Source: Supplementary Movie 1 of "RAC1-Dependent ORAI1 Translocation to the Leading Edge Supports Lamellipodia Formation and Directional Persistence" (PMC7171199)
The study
The authors use the human osteosarcoma cell line U2OS to study the plasma membrane calcium channel ORAI1 and the small GTPase RAC1 in cell migration. They compare wild-type cells with cells in which the ORAI1 gene was knocked out by CRISPR/Cas.

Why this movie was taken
It is the wild-type recording of a 2D random motility assay; a companion movie shows ORAI1-knockout cells. Cells (40,000-50,000 per 35 mm dish) were plated at low density on collagen in L-15 medium with 10% serum and left at least 90 min to adhere before filming at 37 °C. Single panel, transmitted light (described as 10× bright field), no fluorescent marker. The legend gives 1 frame every 2 min and 132 frames, about 4.4 h; the file has 134 frames. No clock is printed. Scale bar 100 µm. Cells were tracked by hand for speed, accumulated distance and directness (straight-line distance divided by total path).

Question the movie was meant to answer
How do wild-type U2OS cells move on collagen, in speed, distance and directness, when no directional cue is given?

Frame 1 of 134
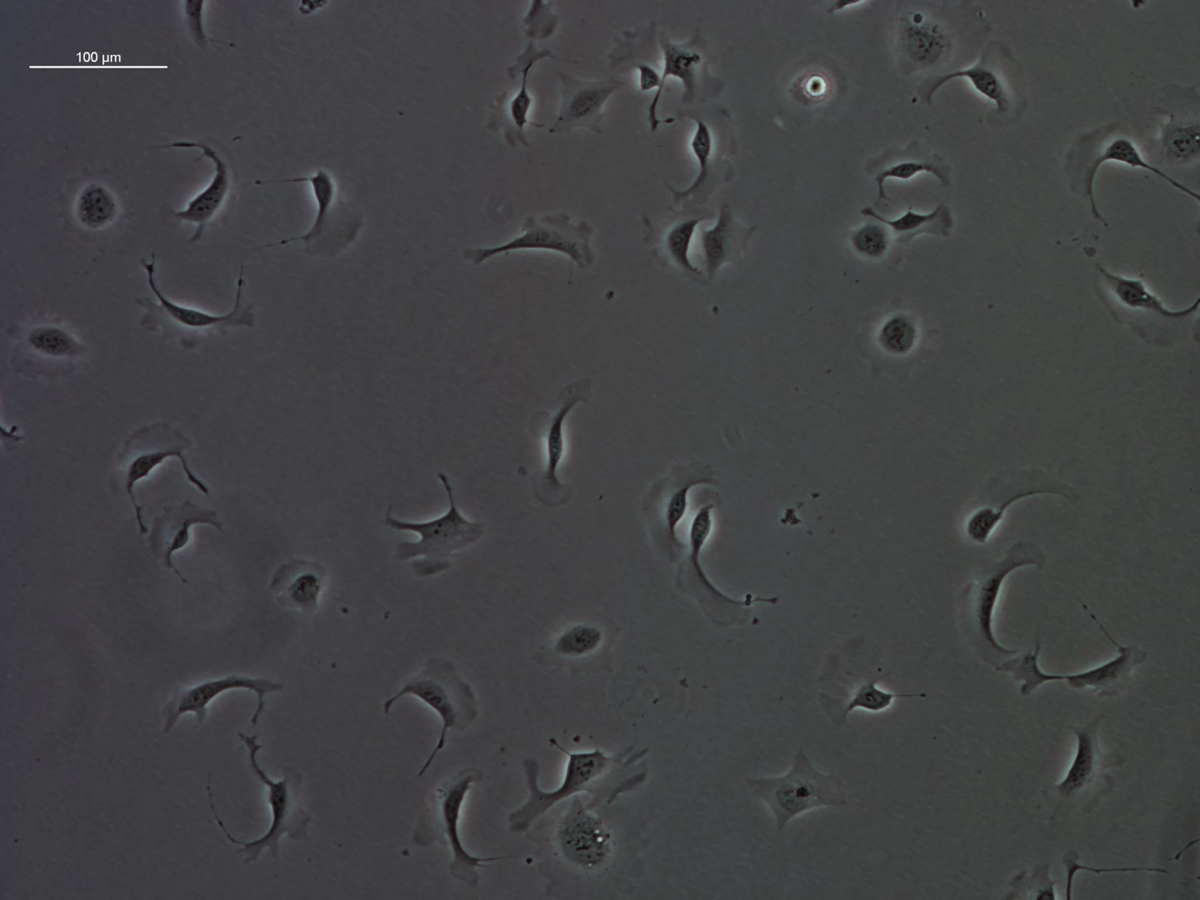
These U2OS osteosarcoma cells crawl singly on collagen, and the assay asks how fast, how far and how straight they go with no imposed cue. In mesenchymal migration generally, RAC1 drives branched actin assembly through WAVE and Arp2/3 to push out a lamellipodium, integrins grip the collagen, and myosin II contraction with adhesion release pulls the rear in. ORAI1 admits calcium when STIM1 senses depleted ER stores, and calcium can influence both adhesion turnover and contractility. Neither protein is visible here; only their possible outcome, shape and movement, can be read.

Most cells have already broken symmetry: many are crescents with a thin, fan-like lamella on the convex side, a thick, dark nuclear region behind it, and a concave rear drawn between slender tails that are probably still adherent. Their fans face different ways, as expected without a shared gradient. Others are spread all round or discoid with no clear front, so polarity is uneven across the population. One compact, refractile cell is barely attached, and could be mitotic, dying or not yet spread. Most cells have free substrate around them, but several touch neighbours, where contact could redirect them. A single frame shows polarity, not motion, so whether the fans really lead remains to be tested.

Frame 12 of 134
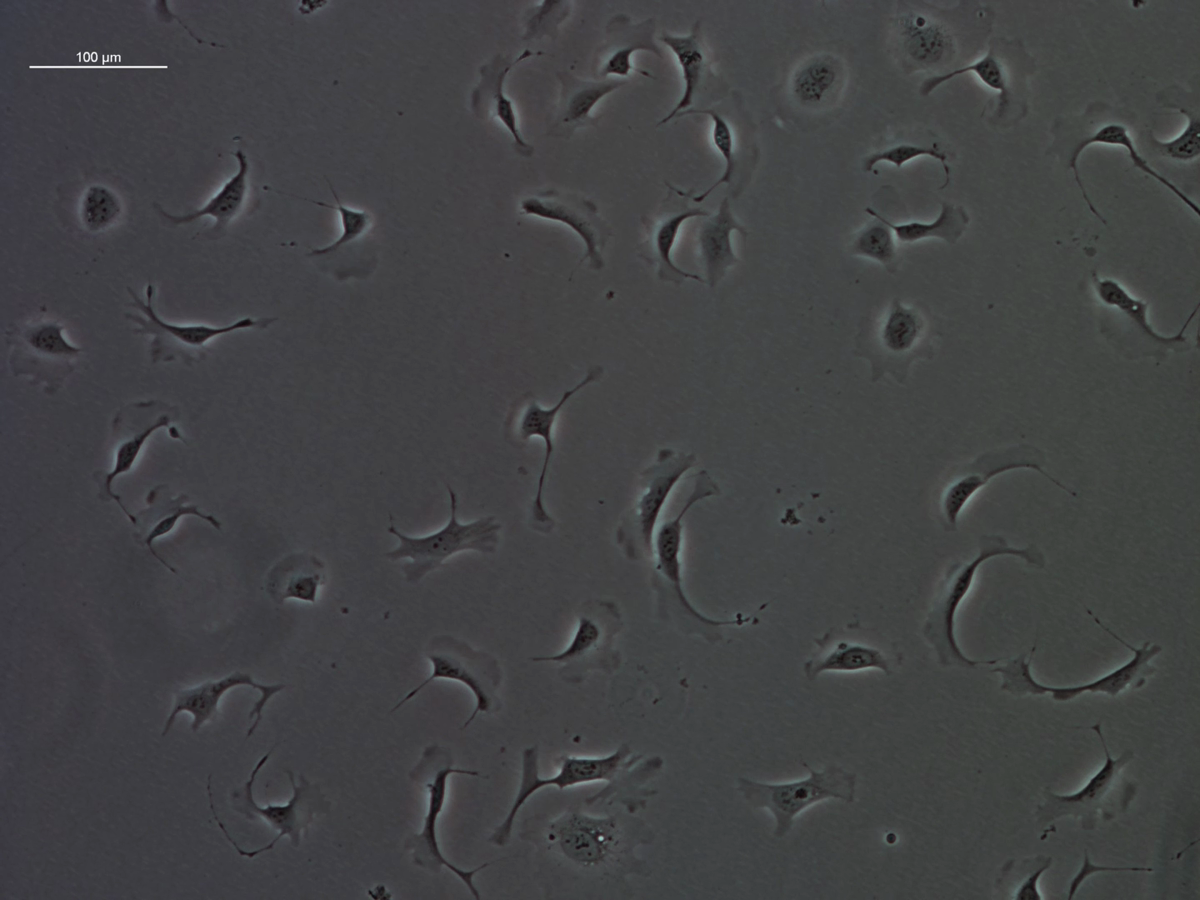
The polarised cells are now crawling with their fans in front, so the lamella is the working leading edge. A crescent near the bottom advances roughly 30 µm in 22 min into the area its fan faced, while its tail draws in. The front probably keeps assembling actin, whereas rear adhesions hold until tension breaks them: one long-tailed cell keeps its tail for about 14 min, then shortens into a crescent within about 4 min.

Other cells are acquiring polarity. One oval cell narrows a tail on one side and fans out on the other. A central spindle cell bulges sideways, its two former ends thinning into tails, which suggests one way the crescents form. Several discoid cells barely move.

The refractile cell flattened into a single discoid cell within about 8 min, so it was probably late in spreading; nothing suggests it was dying, though an earlier rounding episode cannot be excluded.

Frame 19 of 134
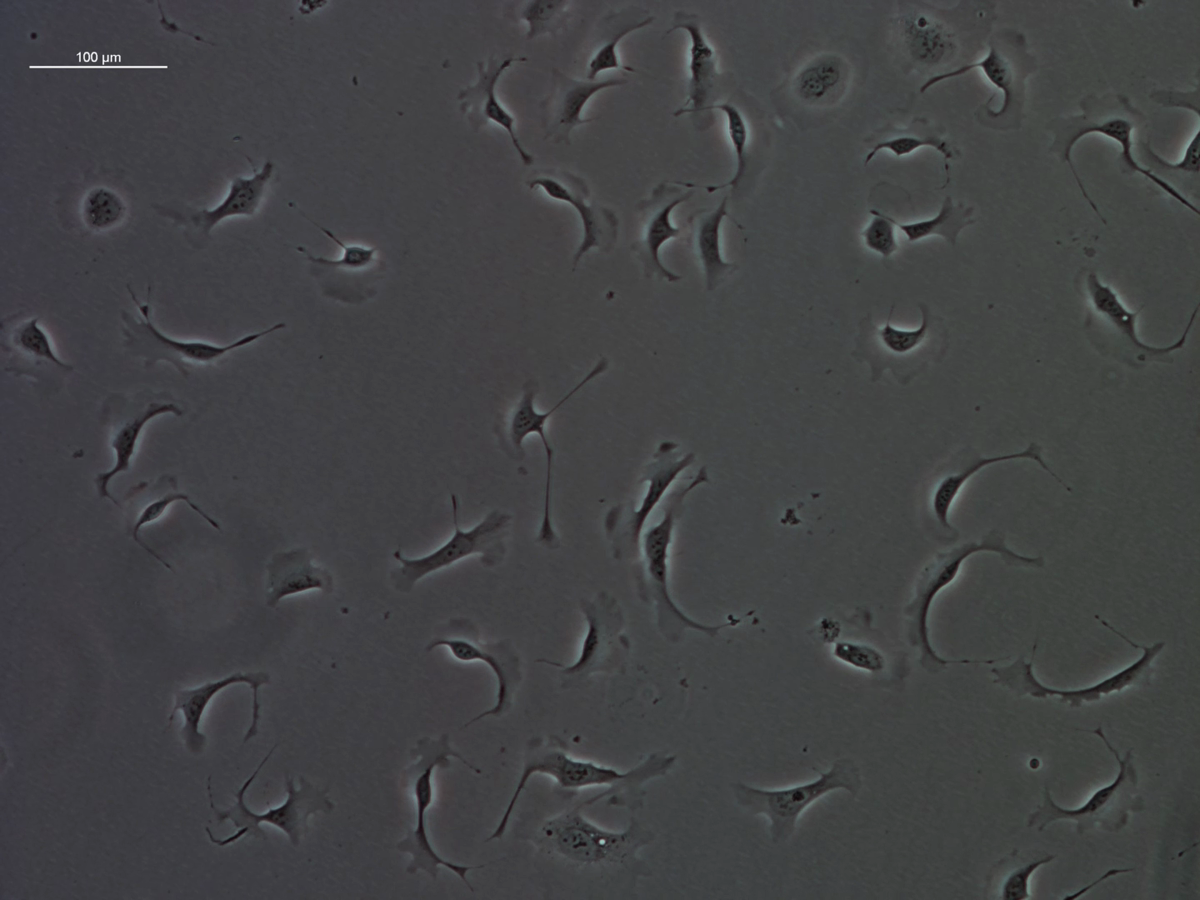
A discoid cell right of centre breaks symmetry here, and it does so from the back. Its spread margin collapses on one side over about 10 min, leaving a concave, refractile rear between two short horns, while the lamella opposite stays open but hardly advances. This is a second route to the crescent, besides the sideways bulging of the spindle cell. In fish keratocytes, myosin II contraction at the prospective rear starts polarisation; something similar probably happens here, although local adhesion loss would look the same. Two other discoid cells remain unpolarised, so timing seems to be set cell by cell.

Rear release also shapes direction. A lower crescent loses one of its two tails within about 4 min, and its fan then faces more toward the side of the surviving arm's convexity. A small fan-shaped cell at upper left carries its body forward about 25 µm in 14 min with its tails still trailing, whereas the central spindle cell, drawn out between two long processes, makes little progress.

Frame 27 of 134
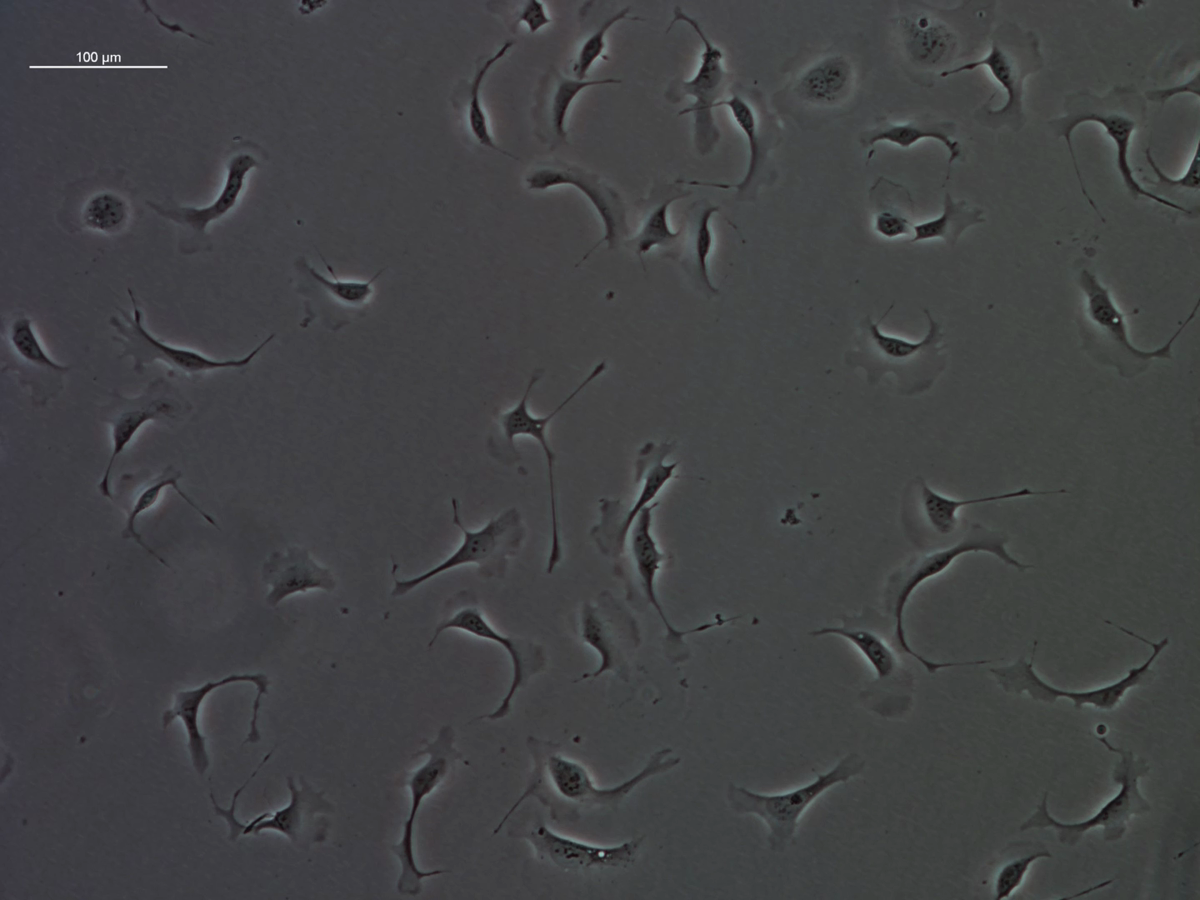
Two more spread cells polarise by losing margin on one side. At the bottom, a broad discoid cell keeps its shape for about 10 min, then collapses into a narrow crescent within about 4 min. It withdraws from the neighbour it touched, so contact may have set its rear, as in contact inhibition of locomotion, although spontaneous contraction would look the same. The other, right of centre, draws out a single tail and fans out on the opposite side without such a collapse.

The central spindle cell shows that a long process need not be just a tether. The end of its lower process creeps roughly 20 µm away from a nearly stationary body, so it probably still protrudes and competes with the lateral fan.

By contrast, the small fan-shaped cell at upper left shortens its long tail and carries its body about 25 µm in 16 min. One dominant front and timely rear release seem to favour progress. Several discoid cells remain in place.

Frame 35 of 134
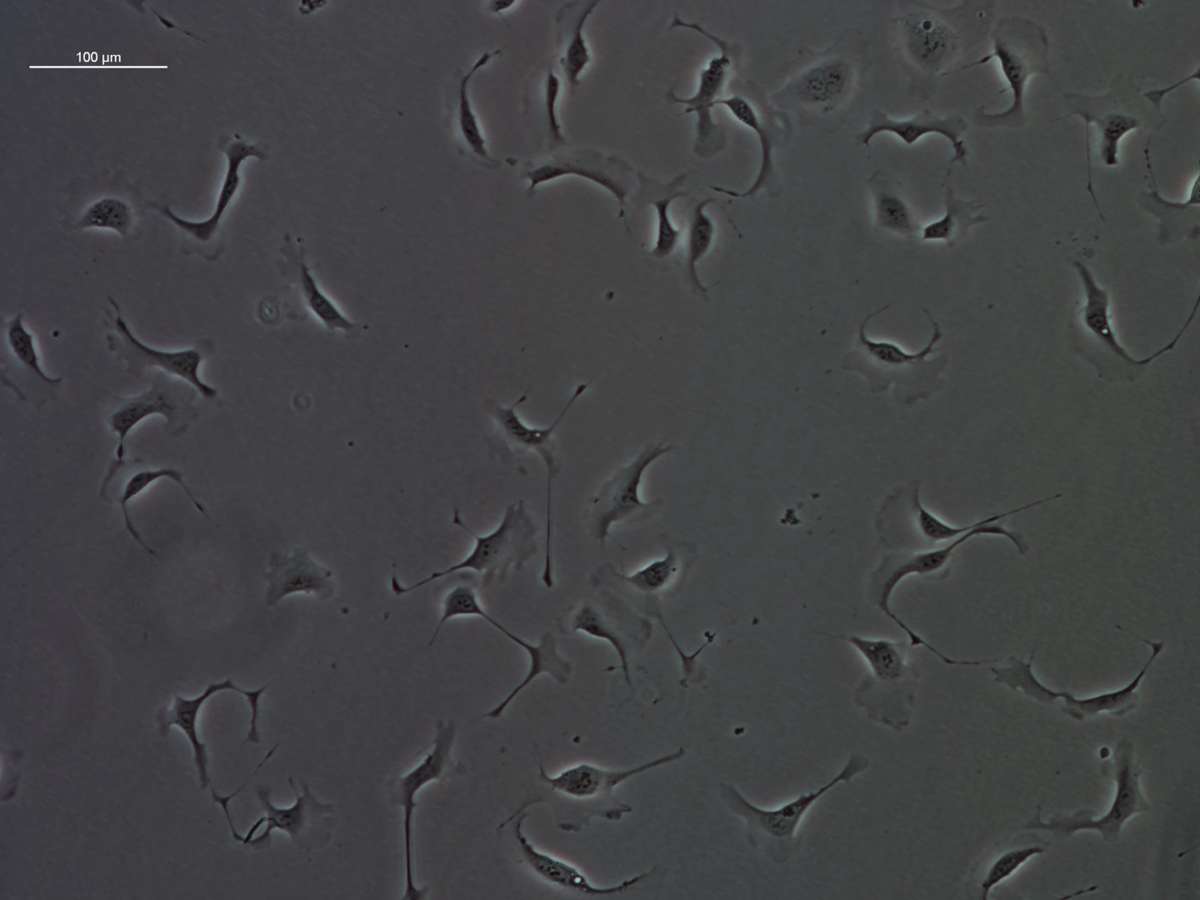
The touching pair near the centre separates in an abrupt rear release. Within about 4 min the lower cell's tapered contact end lets go and recoils into a blunt, compact body, while its far tail stays anchored. Its former partner then opens into a crescent and a gap forms between them. Stored contractile tension probably drove the snap; this could be contact inhibition, but simple adhesion failure fits too. To the right, two other cells have come into contact without yet withdrawing, so contact does not force immediate separation.

At upper right a crescent loses a tail of roughly 70 µm within about 4 min, leaving a compact body behind its fan. The discoid cell at upper left flattens one margin gradually over the last 8 min or so, again breaking symmetry at the rear.

The fast small cell releases its tails but becomes elongated with its lamella now to one side, so release can also cost directness. In the central spindle, the upper arms shorten while the lower end creeps another 10 µm, still without carrying the body.

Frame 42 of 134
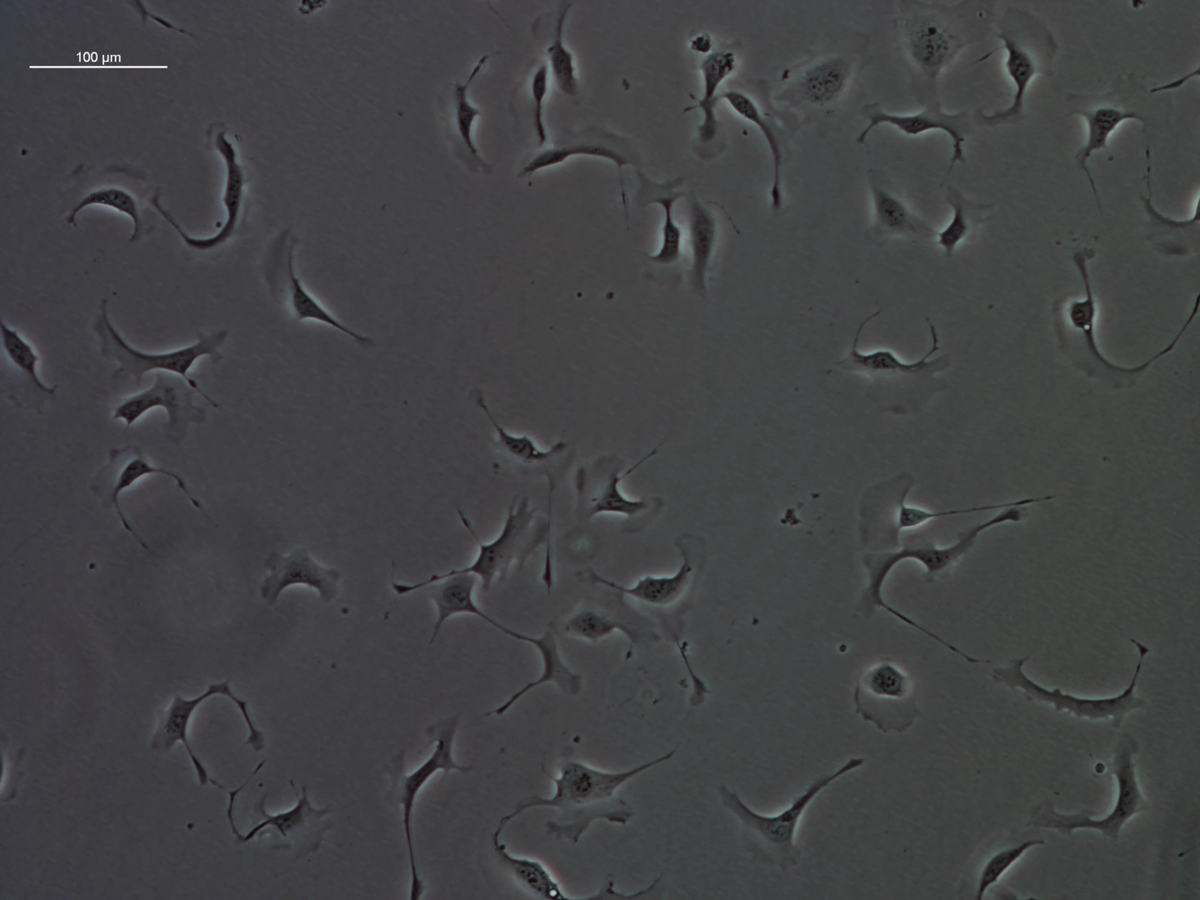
Rear release dominates again, and in one cell it removes the rear while leaving the front. A fan-bearing cell right of centre, touching a neighbour's tail, pulls in its rear corners mostly within about 4 min and becomes compact and refractile. Its fan stays open, but instead of advancing, the cell then respreads a thin margin around its body, so in this cell release does not yield immediate progress. Stored tension or contact could have triggered the collapse.

The discoid cell at upper left shows a different outcome: its flattened side deepens into a concave rear between two horns while a fan remains opposite, supporting rear-first symmetry breaking. The fast small cell expands its lateral lamella and draws out a long tail behind, turning its front.

The central spindle withdraws its upper-right arm. Its lower end has stopped creeping, which weakens the idea of a sustained competing front, though the body now shifts about 10 µm toward that end. The crescent to its right now has lamellae on two sides and gains little ground. The overlapping pair farther right still touch, so contact alone does not force separation.

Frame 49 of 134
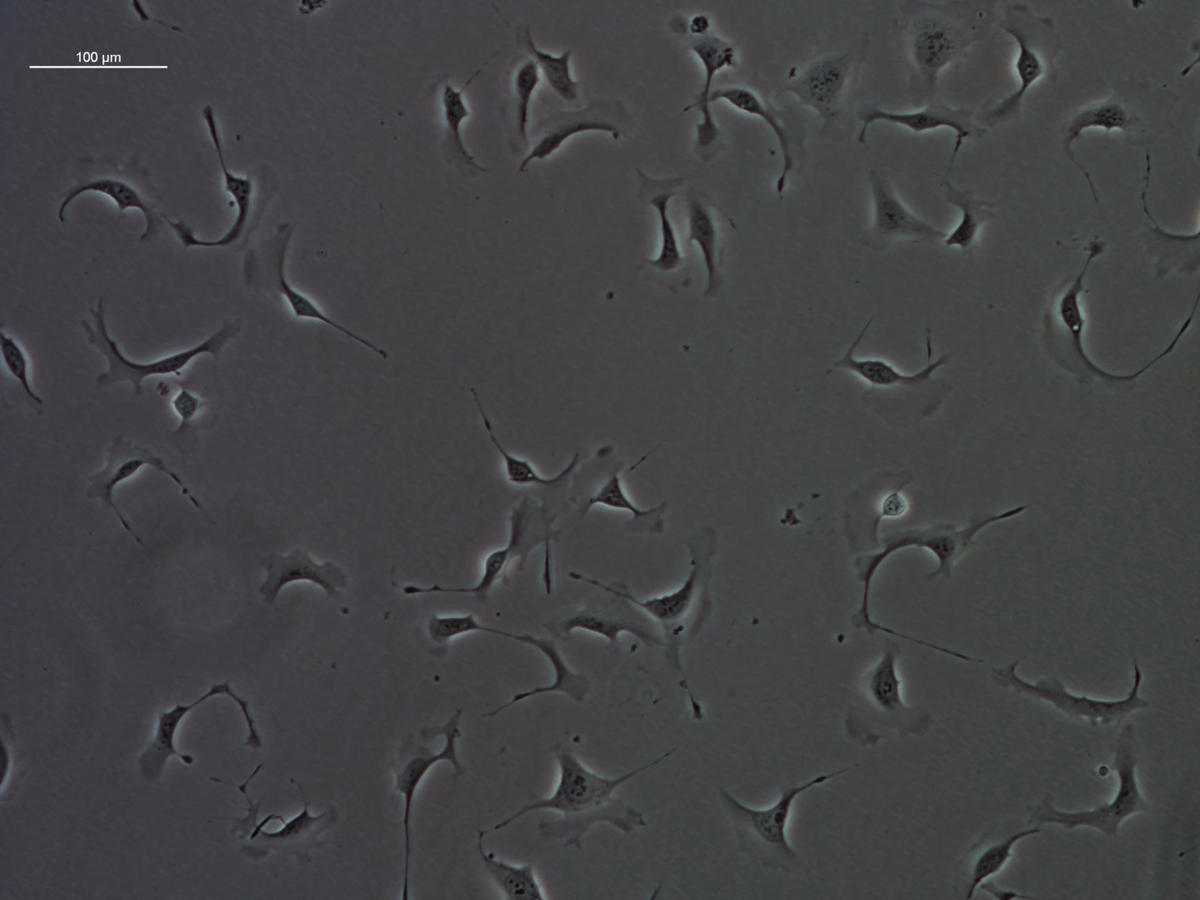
Stored rear tension is released abruptly in several cells, and two of them lose most of their spread shape. In the overlapping pair right of centre, one cell holds a tail of roughly 100 µm, then lets go within about 2–4 min. Its body rounds up while its fan stays open, which argues for contractile recoil rather than mitotic rounding. At left, a fan-bearing cell beneath a crescent also becomes compact and refractile, within a single 2-min step, and its nucleus is carried about 15 µm toward its fan within 6 min. Its thin residual margin fits recoil too, but early mitosis cannot be excluded. Here, then, recoil does move the body.

Such collapse need not erase direction. The cell that collapsed and respread earlier now tapers on one side and enlarges its fan on the other, where its fan had persisted; surviving front adhesions or actin organisation probably preserved the axis.

Near the centre, a cell detaches from its neighbour within about 4 min but stays tethered by a thin process on its far side. Contact-triggered retraction is possible, but several other touching cells stay together.

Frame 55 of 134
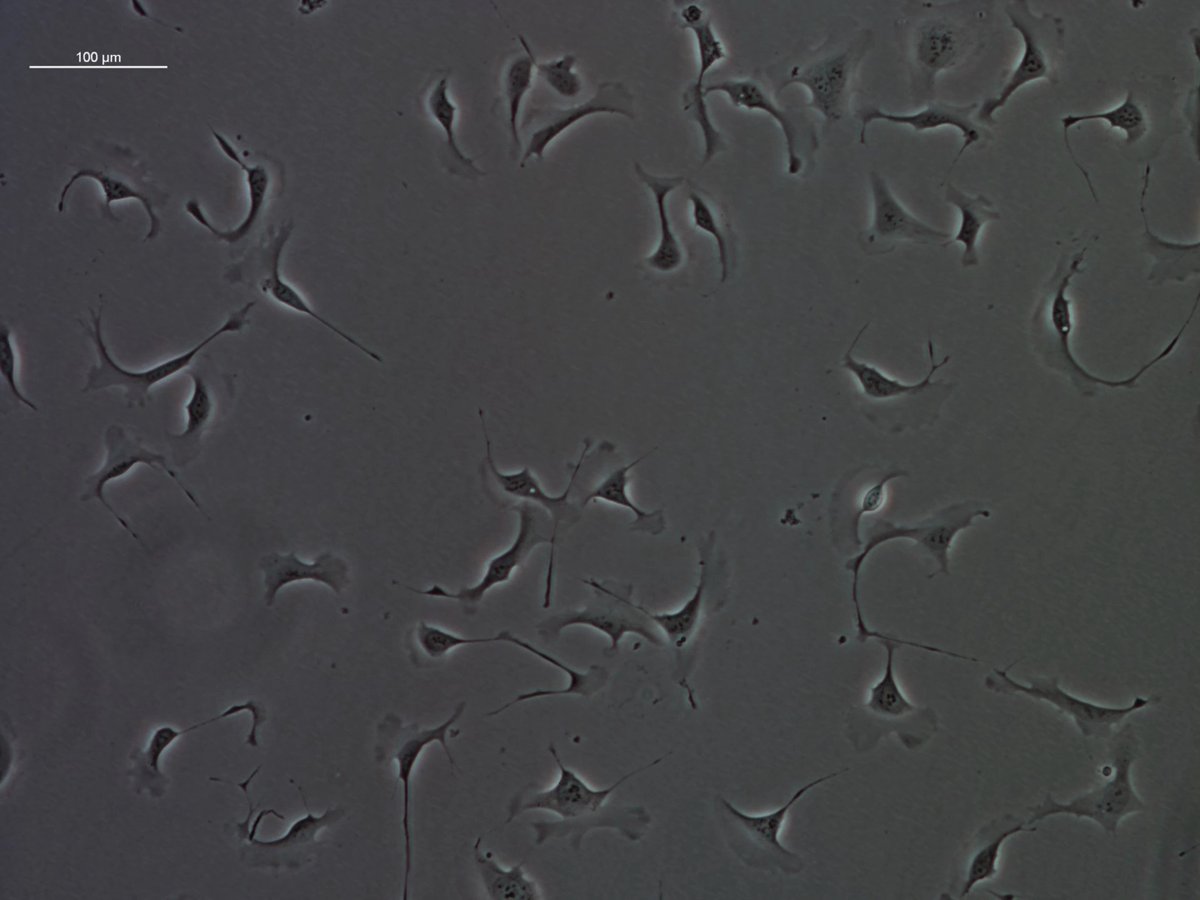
The two cells that had collapsed recover along the axis they held before, which fits elastic and contractile recoil with the front retained. The compact cell beneath the crescent at left flattens into a spindle within about 12 min and opens a lamella on one side, so early mitosis now looks unlikely. The rounded cell of the overlapping pair elongates and moves its body roughly 15 µm toward its persistent fan, although it is still refractile. The earlier collapsed cell just below them has also drawn out a distinct tail opposite a widening fan. Surviving front adhesions probably let these cells re-establish polarity without choosing a new direction.

Elsewhere, the overlapping partner draws in its free arm by about 30 µm while its long opposite tail holds. The upper-right crescent carries its body about 10–15 µm forward, stretching its rear arms. The central spindle, still drawn out into its long lower process, also creeps about 10 µm along it, toward the anchored end. The process end may therefore guide the body rather than only hold it, and speed remains uneven between cells.

